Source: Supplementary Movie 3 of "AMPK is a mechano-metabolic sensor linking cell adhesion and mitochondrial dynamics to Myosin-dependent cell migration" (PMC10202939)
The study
The authors compare cancer cell lines moving in soft 3D collagen I gels, and ask how adhesion, traction on the matrix, mitochondria and the actomyosin cytoskeleton relate to the way single cells migrate.

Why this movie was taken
It belongs to the traction measurements, in which collagen fibres are tracked directly, without beads. One live, untreated HT1080 human fibrosarcoma cell expressing LifeAct-GFP (labels F-actin) is embedded in bovine collagen I. Fibres are unlabelled and imaged by reflected laser light on a confocal microscope. This is the recording of Supplementary Movie 1 recoloured: colour codes depth in the gel, not different markers. Which colour is nearer or deeper is not stated. The bright cell body seems to be included in the colour coding, though the caption mentions only the matrix. Single panel. The methods give stacks 30 µm thick, 1 µm steps, every 2 min; whether each movie frame is one time point is not stated. No clock or scale bar is visible in the frames supplied.

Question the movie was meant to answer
Does the collagen around the cell move over time, and if so where and at what depth?

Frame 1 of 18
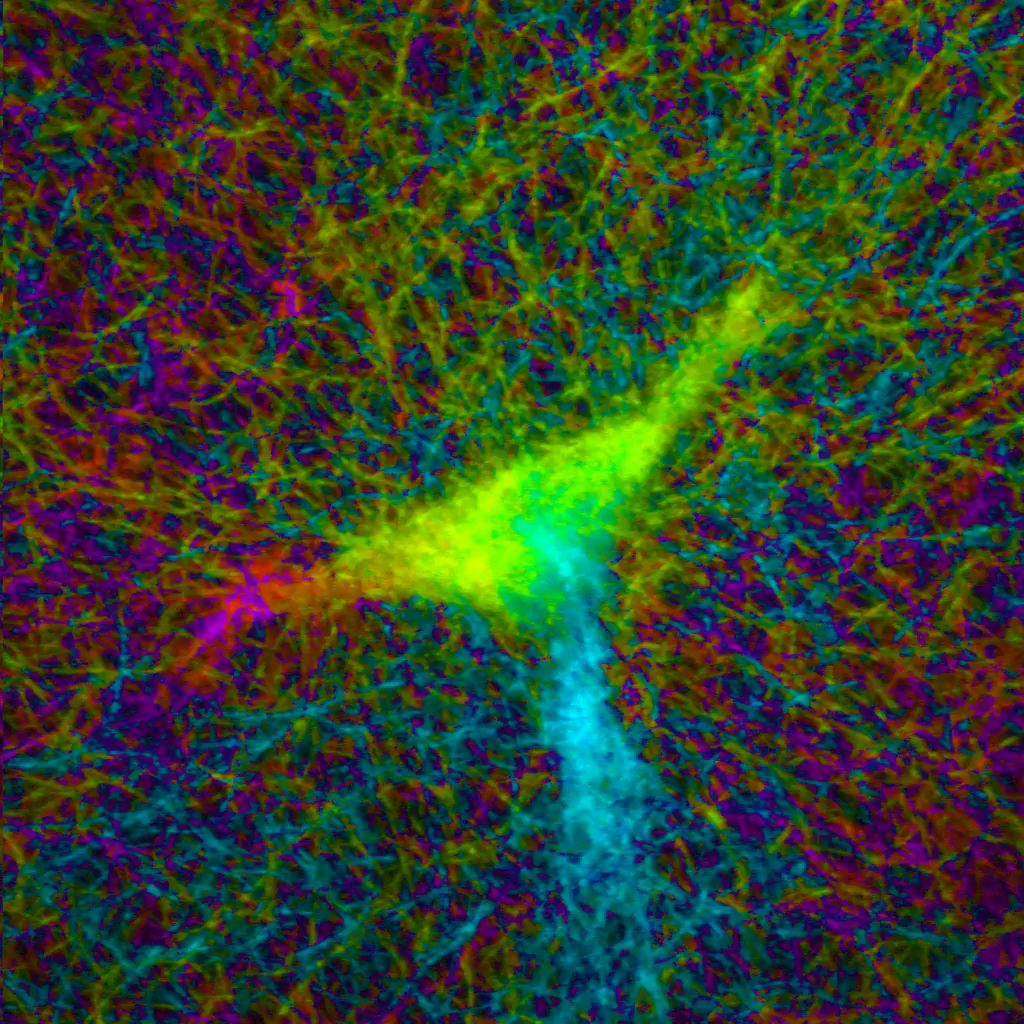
An HT1080 fibrosarcoma cell sits in a network of collagen I fibres that it can grip, pull and bend. In cells like this, actin polymerisation extends protrusions, integrins couple their actin to collagen, and myosin II contraction pulls the fibres toward the cell body. Collagen under strain aligns and densifies (PMC2691583), so such pulls can reach far. Tracking the fibres themselves tests whether, where and at what depth this cell displaces its matrix.

The cell is now spread in mesenchymal fashion along one long axis: a slender arm stays near the level of the body, and an opposite arm slopes progressively away from it. The third, broad band at the body's flank is most probably not an arm but a dense collagen bundle. In the companion recording of this cell it shines in reflected light without LifeAct, which covers only the body, the two arms and a short lobe at the bundle's base. The cell itself also reflects, so brightness here does not report F-actin. The bundle slopes the opposite way in depth to the opposite arm, so any traction should have a component through the gel's thickness.

Most surrounding collagen forms a crisscross mesh, but strands fan out beyond the bundle roughly along its axis. That would fit earlier pulling by this cell, though gel polymerisation could also align fibres, and a dim, actin-poor process inside the bundle cannot be excluded. A single frame shows arrangement, not force; displacement and recoil must come from later frames.

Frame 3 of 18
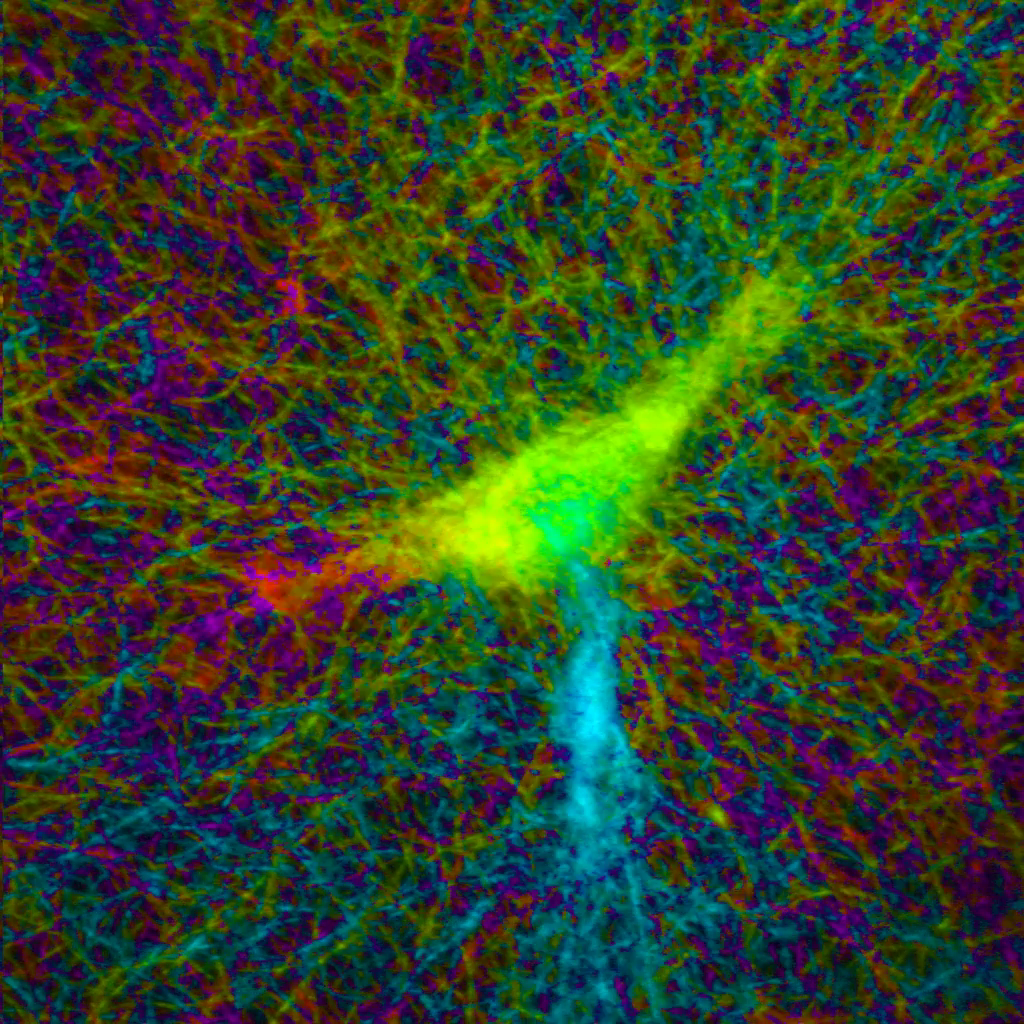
The cell is beginning to polarise toward its slender arm, which is acting as the front. This arm's tip has advanced about 4 µm into the mesh, its inner shaft has thickened, and the body has shifted toward it. Actin assembly at the tip, with myosin II drawing the body forward along new integrin anchors, would probably explain this. If each frame is one 5-minute step of the companion recording's clock, this took about ten minutes.

The opposite side is giving ground. The opposite arm has lost about 7 µm of its far end, as if its adhesions were releasing. The body has drawn back from the base of the collagen bundle, where the companion recording shows the LifeAct-labelled lobe shortening, so the bundle now joins the cell by a narrower, dimmer neck. As the cell leaves that base, the body's depth becomes more uniform.

The collagen is already moving inward. Fibres beyond the slender tip shift a little under 1 µm toward it even as it advances, and the bundle's inner part shifts about as far toward the body, less so farther out. The gel beside the shortening arm barely moves, so this looks like early traction through the slender arm and the bundle rather than whole-field drift. The retraction produces no obvious recoil, which suggests gradual release.

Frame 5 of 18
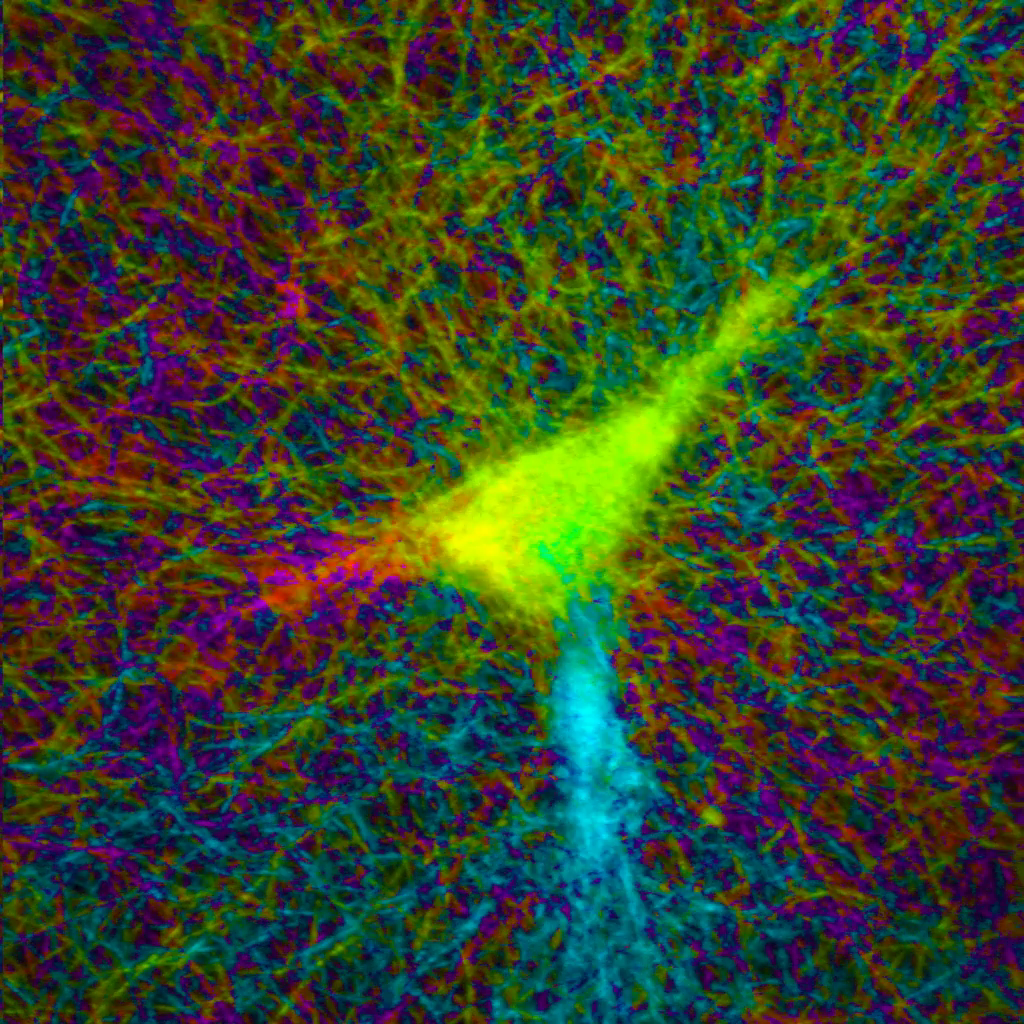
The cell is now gathering its contents into a compact, triangular body and pulling on the matrix ahead of its slender arm. That arm thins and tapers to a point that reaches slightly further into the mesh, while fibres beyond it shift about another half micrometre toward it. Tip extension and inward fibre motion together fit an arm that grips while it grows, with myosin II loading its new anchors. Cytoplasm flowing out of the arm could also explain its thinning.

The body's lower flank bulges back toward the collagen bundle, which stays bright up to the cell, so the cell keeps a hold there rather than committing wholly to the slender arm. The opposite arm holds its shortened length instead of withdrawing further. More of the body now lies at one depth.

The bright speck beside the bundle shifts slightly toward it. It is not alone: gel on the slender-arm side has drawn toward the cell while gel on the far side stays nearly still, so the field as a whole converges slightly on the cell. This convergence is better evidence of traction than the speck.

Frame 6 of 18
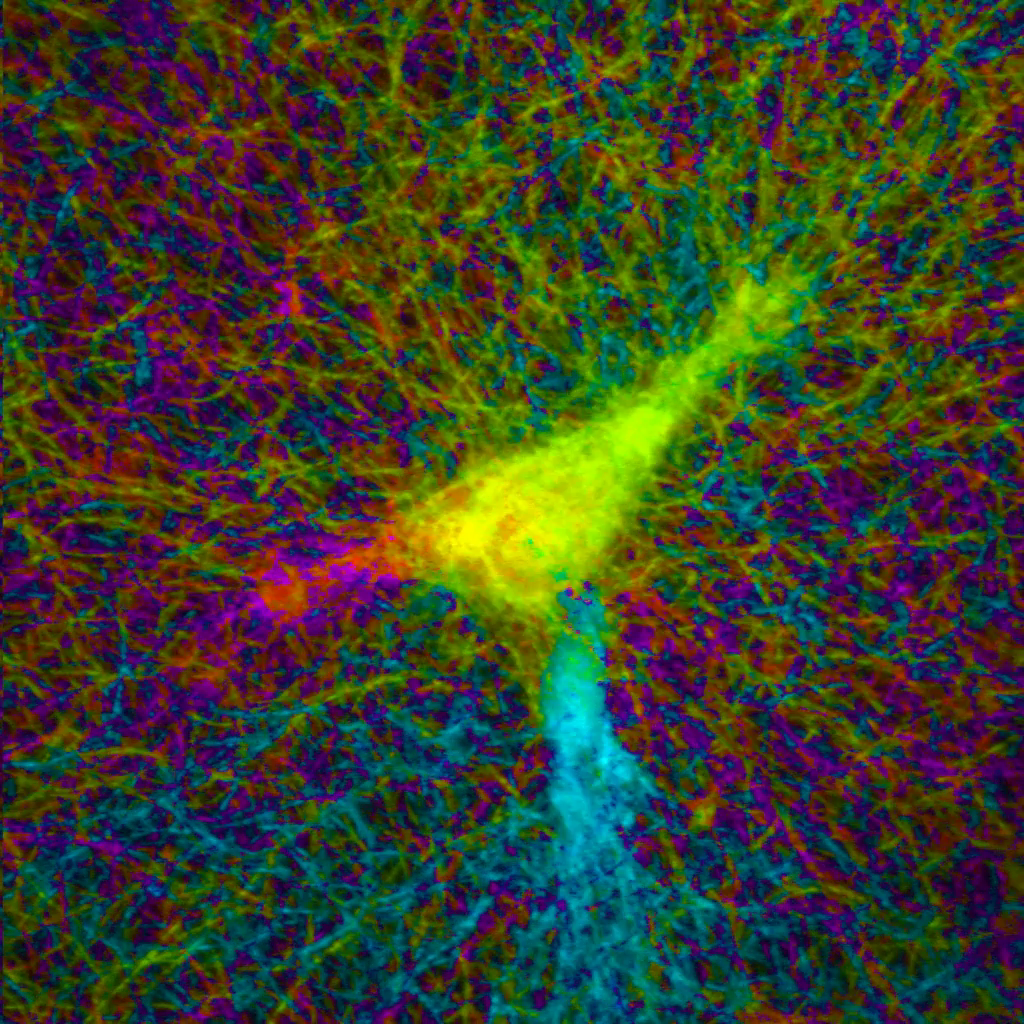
The cell is giving its surrounding collagen a distinct inward pull. In this single step the convergence of the gel on the cell roughly doubles: after allowing for a small sideways drift, fibres beyond the slender tip, along the flank between that arm and the bundle, and in the bundle itself each move about half a micrometre toward the cell. Myosin II contraction through several anchors at once would probably explain this.

The slender arm has lost its fine point and ends in a blunter, ragged tip, perhaps because weakly anchored extensions collapsed or spread among several fibres. The fibres ahead of it move inward rather than springing away, so the arm has not let go. The opposite arm ends in a more distinct, brighter swelling, which could be material pooling in a stalled retraction or a fresh protrusion; reflected light cannot tell them apart.

The body's depth shifts toward the opposite arm, while the bundle stays bright at its own level. The neck joining body and bundle is dim and mixed in depth, so the link probably runs obliquely through the gel. Fibres on the slender-arm side also shift depth in the same direction over these early frames, so part of the body's change may be shared with the gel.

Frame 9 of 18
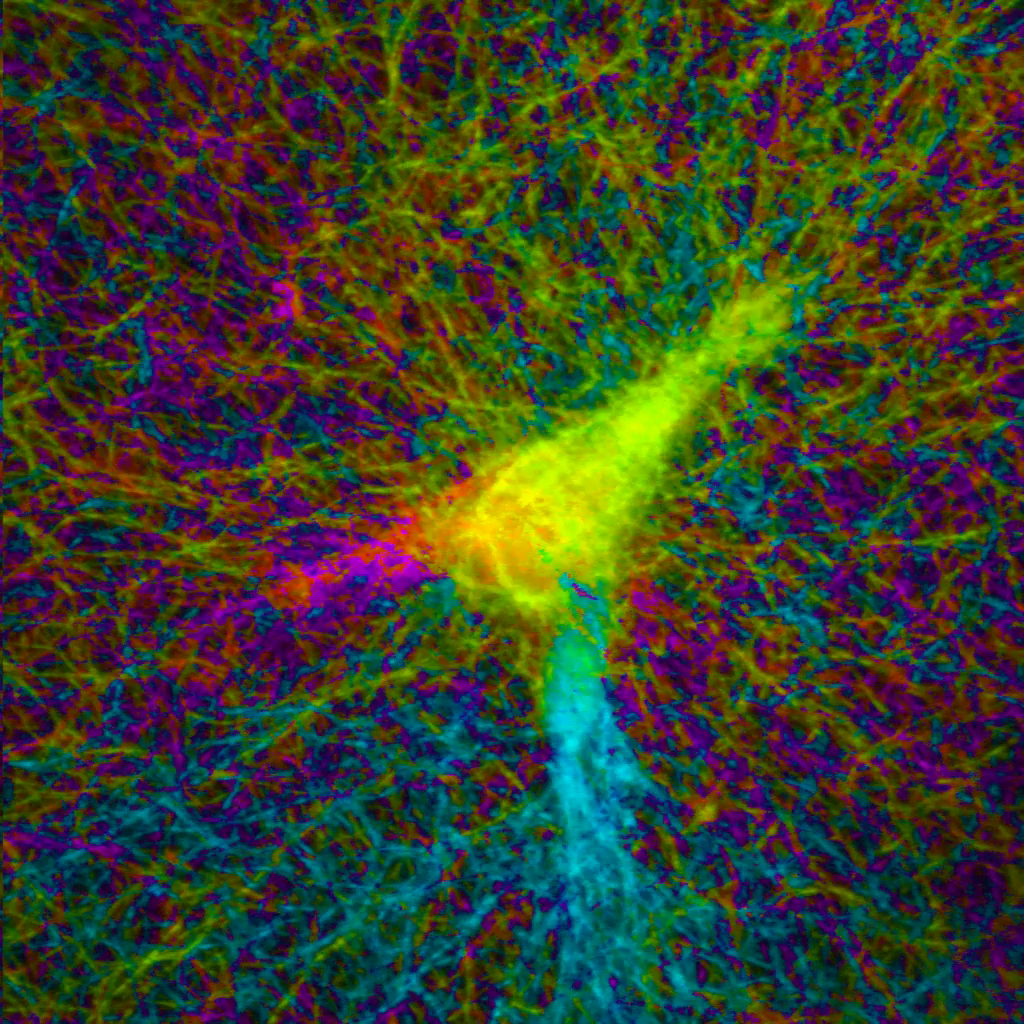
The cell is drawing in its flank beside the opposite arm and shifting its bulk into the base of the slender arm, while holding the collagen it has already pulled. The body's edge on that flank recedes, and the slender shaft thickens although its blunt tip gains no ground. Myosin II contraction at the flank, pushing cytoplasm forward, would probably explain this.

The opposite arm's swelling dims and moves slightly toward the body, which favours stalled retraction over fresh protrusion. The body nevertheless shifts slightly further toward that arm's depth, so the link may still carry load. The collagen bundle stays joined to the cell across its dim neck.

Fibres beyond the slender tip keep the inward position they reached earlier, so the shortening tip produces no recoil there. The inner bundle and the gel between it and the opposite arm creep about another half micrometre toward the body, so traction on that side continues. The whole field briefly shifts and returns in between, but this common movement does not remove the convergence on the cell. Strands of the fan beyond the bundle become more distinct and lie more nearly along lines toward the body, consistent with alignment under tension.

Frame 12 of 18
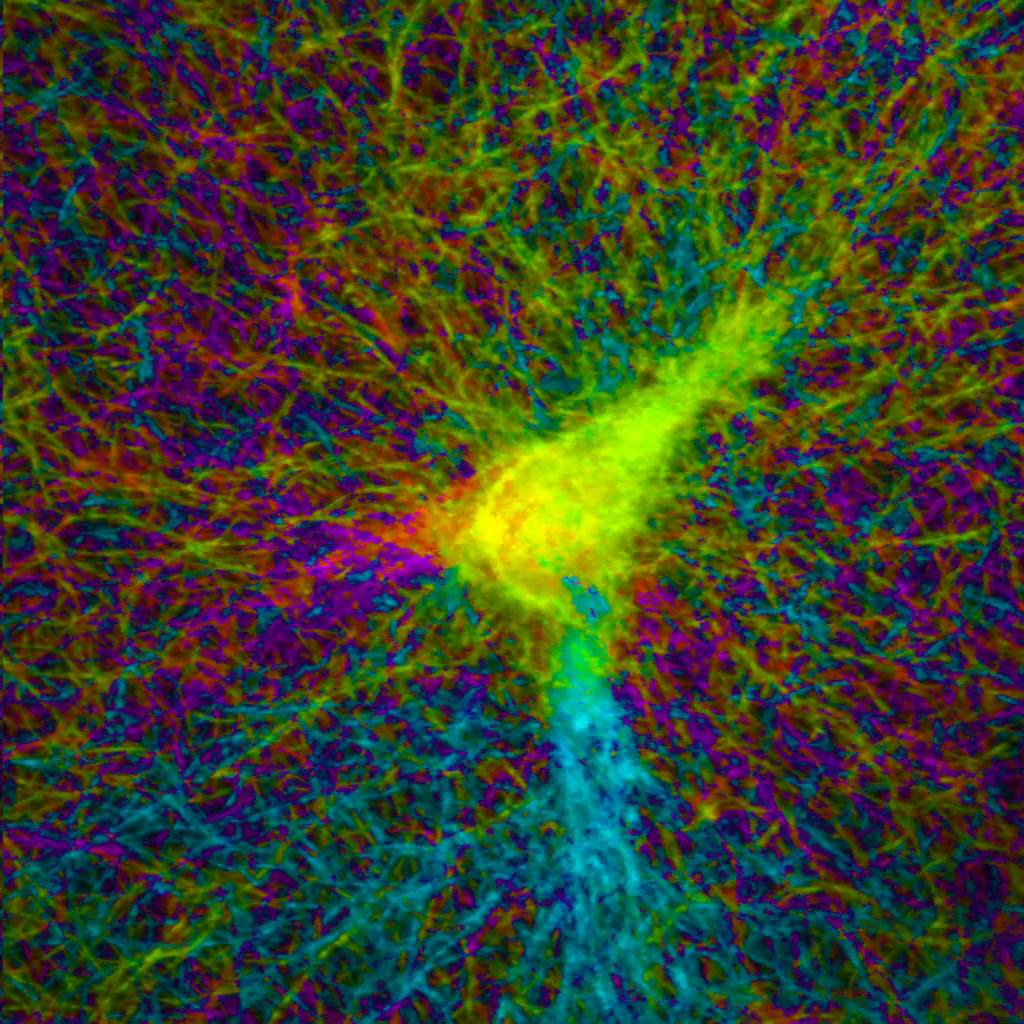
The cell is pulling in toward its centre without advancing, and the matrix follows it. The slender arm's tip frays and draws back by about 1.5 µm, while the middle of its shaft stays broad. The opposite arm's swelling is gone, leaving faint strands that converge on the body, and the flank there rounds up. Curved bands persist along this flank; they may be contractile cortex, but reflected light does not identify actin. The body's depth shifts slightly back toward the slender arm's.

The collagen bundle dims and loosens into separate strands along its middle, mostly late in the interval, while its end near the body brightens and takes on the body's depth. The bundle may be splaying as it is drawn in, though fading or a focus change could contribute.

Fibres do not spring back as the arms shorten. Gel above the cell and the inner bundle below it both move about half a micrometre closer to the body, so convergence across the bundle's axis grows while fibres beyond the slender tip hold their place. The matrix therefore stays loaded, or keeps its remodelled shape; collagen gels can be irreversibly remodelled by cell traction (PMC5635002), and this movie alone cannot separate the two.

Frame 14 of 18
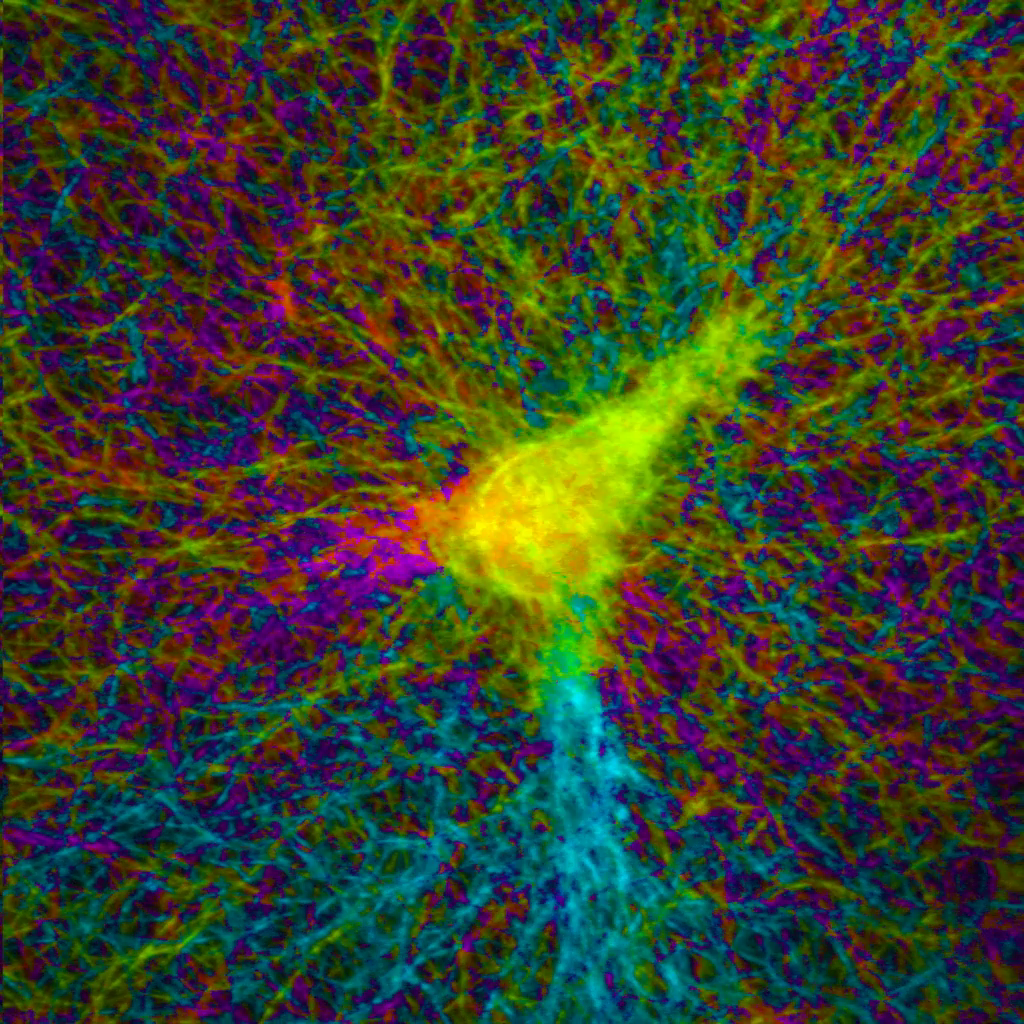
The cell is contracting toward its centre again and giving the matrix a second clear pull. The slender shaft's outer part narrows and its tip withdraws by about 3 µm, farther than the nearby fibres move. The flank facing the collagen bundle fills out over the former dim notch, mostly late in the interval. Cortical myosin II, squeezing cytoplasm out of the shaft, would probably explain both.

The body's depth turns again toward the opposite arm's, reversing the last shift. A short stub persists there with brighter material at its base, so that anchor may still carry load, though body rounding could also change the depth signal.

Most of the field shifts sideways together by about 1 µm, mainly late. Beneath that drift, fibres on opposite sides of the cell still move toward each other, by up to about half a micrometre, and the bundle with its fan is drawn toward the body by a similar amount. The fan's strands now point more directly at the cell than at the start. The bundle narrows near the neck but stays connected, so tension is probably still rising along it, and no recoil follows the slender tip's withdrawal.

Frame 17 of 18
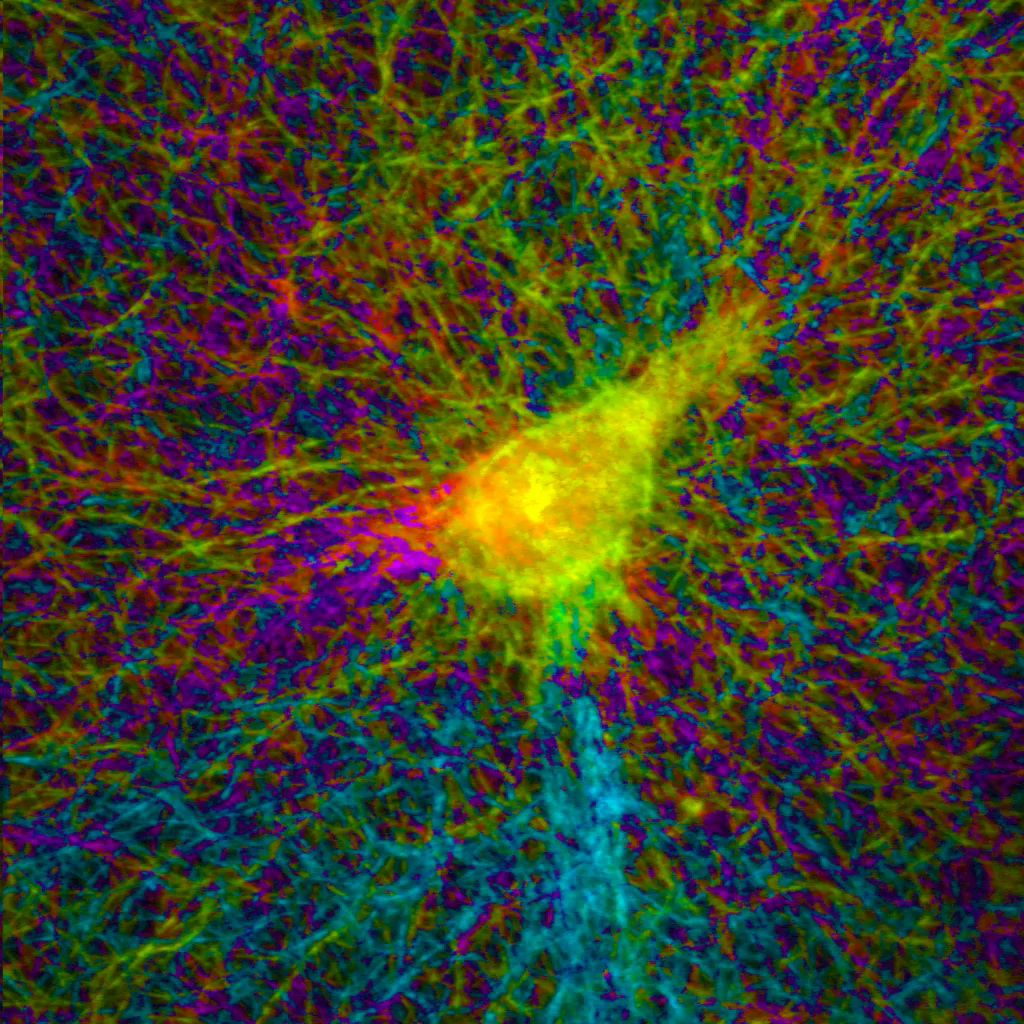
The collagen bundle that tied the cell's flank to the gel gives way, and the matrix beyond it recoils. The bundle frays into parallel strands, then a dim gap opens across it. As it frays, the fan beyond moves about 1.5 µm away from the cell in one step and a further 1 µm in the next, while the far gel on the other sides stays within about 0.5 µm. On the cell's side of the gap, strands move about 1 µm the opposite way, toward the body. Motion in opposite directions across a break shows that the bundle had been held under tension, at its own depth.

The short spikes left on the body's flank are probably collagen strands still held by the cell: the companion recording shows no LifeAct in them, and the labelled body ends above them. The bundle therefore seems to have parted or slid apart along its length rather than simply being released at the cell's adhesions. Excess traction, slipping of weakly crosslinked fibres or local proteolysis could each do this, and the movie reports none of them directly.

The pull elsewhere is kept: fibres beyond the slender arm hold their inward position. The slender shaft narrows and dims while its tip holds roughly in place, probably as contents drain into the body. Its depth, with the body's, shifts toward the opposite arm's, where the short stub persists.

